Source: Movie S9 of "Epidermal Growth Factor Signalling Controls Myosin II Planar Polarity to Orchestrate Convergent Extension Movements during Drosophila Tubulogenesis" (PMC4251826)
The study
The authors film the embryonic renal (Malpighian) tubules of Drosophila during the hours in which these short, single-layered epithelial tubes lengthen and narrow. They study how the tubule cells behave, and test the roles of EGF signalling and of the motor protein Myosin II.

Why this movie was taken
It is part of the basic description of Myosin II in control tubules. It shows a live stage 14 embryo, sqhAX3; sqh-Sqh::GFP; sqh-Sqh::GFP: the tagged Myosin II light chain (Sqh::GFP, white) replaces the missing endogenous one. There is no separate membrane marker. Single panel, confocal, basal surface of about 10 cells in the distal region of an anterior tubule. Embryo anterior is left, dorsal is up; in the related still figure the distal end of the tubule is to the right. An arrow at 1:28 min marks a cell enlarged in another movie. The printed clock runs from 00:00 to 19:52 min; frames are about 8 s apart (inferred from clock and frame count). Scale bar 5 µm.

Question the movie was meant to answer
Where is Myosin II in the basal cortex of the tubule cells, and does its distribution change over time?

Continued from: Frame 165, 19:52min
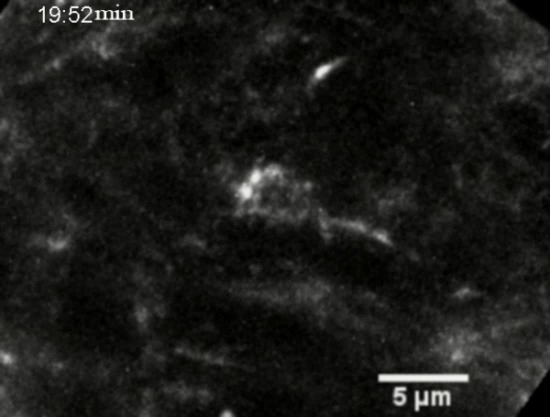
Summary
The renal tubule is a single-layered epithelium that lengthens and narrows mainly by exchanging neighbours. Myosin II filaments pull on basal cortical actin, and because Sqh::GFP replaces the endogenous light chain, its signal shows where motors gather, though not how much force they make. Pools assembled from haze or faint outlines, often compacted, then dispersed, usually within one to two minutes. The same cells then reloaded the same side. The cell that opened the movie pulsed again proximally from about 03:12, 05:28 and 08:16; the arrowed cell pulsed from about 01:12, 05:12, 09:12 and 11:36; and the central cell around 00:32, 02:30 and 06:10, probably also 08:08 and 11:44. Neighbours were often out of phase (03:20, 04:48), yet sometimes loaded together, as at 11:20 and in four successive borders at 15:52. After a lull around 12:40–13:28, pools returned, so bleaching does not explain the losses. By 19:52 a meshwork and short streaks had replaced the earlier pools. Pulsed pulling at one side of each cell could bias neighbour exchange along the tubule, but no exchange was clearly visible.

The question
Basal Myosin II gathers mainly in crescents or lines along the proximal edges of cells, and its distribution changes within tens of seconds. The movie answers the timing part clearly: pools form, reshape and vanish while others grow nearby (00:00–01:04, 02:16–03:20, 10:00–11:44), and the cells that can be followed pulse again after about two to four minutes, without a fixed period. It answers the location part less completely. Crescents curving around dark cell centres at 00:00, 02:56, 06:08 and 10:40, and repeats on the same side of the same cell, support a proximal bias, but without a membrane marker many border pools have no certain owner. Cables, meshworks and non-proximal arcs (04:48, 09:44, 17:44) show possible exceptions. Focus shifts and about 10 cells in one embryo limit how far the bias and interval can be generalized.

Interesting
First, Myosin II pools begin and end differently. Some compact before vanishing (06:08–06:56), while others loosen into a meshwork (05:52–06:08). Conversely, meshworks over a basal face gave way to proximal lines in three cells (05:12–05:44, 10:16–10:40, 14:56–15:28). Actin connectivity, resistance from neighbours or local phosphatase activity might decide this; in Drosophila follicle cells a myosin phosphatase subunit sets the rhythm of basal pulses (PMC4759631). I am fairly sure of the sequences, but not the cause. Imaging F-actin with Myosin II and cutting neighbouring borders by laser would test it.

Second, one dorsal cell's pool shifted about 3 µm dorsally along its edge by 12:08, and a later pool moved ventrally by 14:56. The cortex may slide, or motors may assemble ahead and disassemble behind. I am moderately sure of the shifts. Photoconverting tagged motors within a pool would separate these.

Third, rings about 2–4 µm across appeared distal-ventrally at 00:16 and 08:32 and dorsally at 01:44; three collapsed, but the larger dorsal ring fragmented. They could surround retracting protrusions or small surface patches. Their appearance is clear, but their identity and tissue are uncertain. A membrane marker with fast z-stacks would show what they enclose.

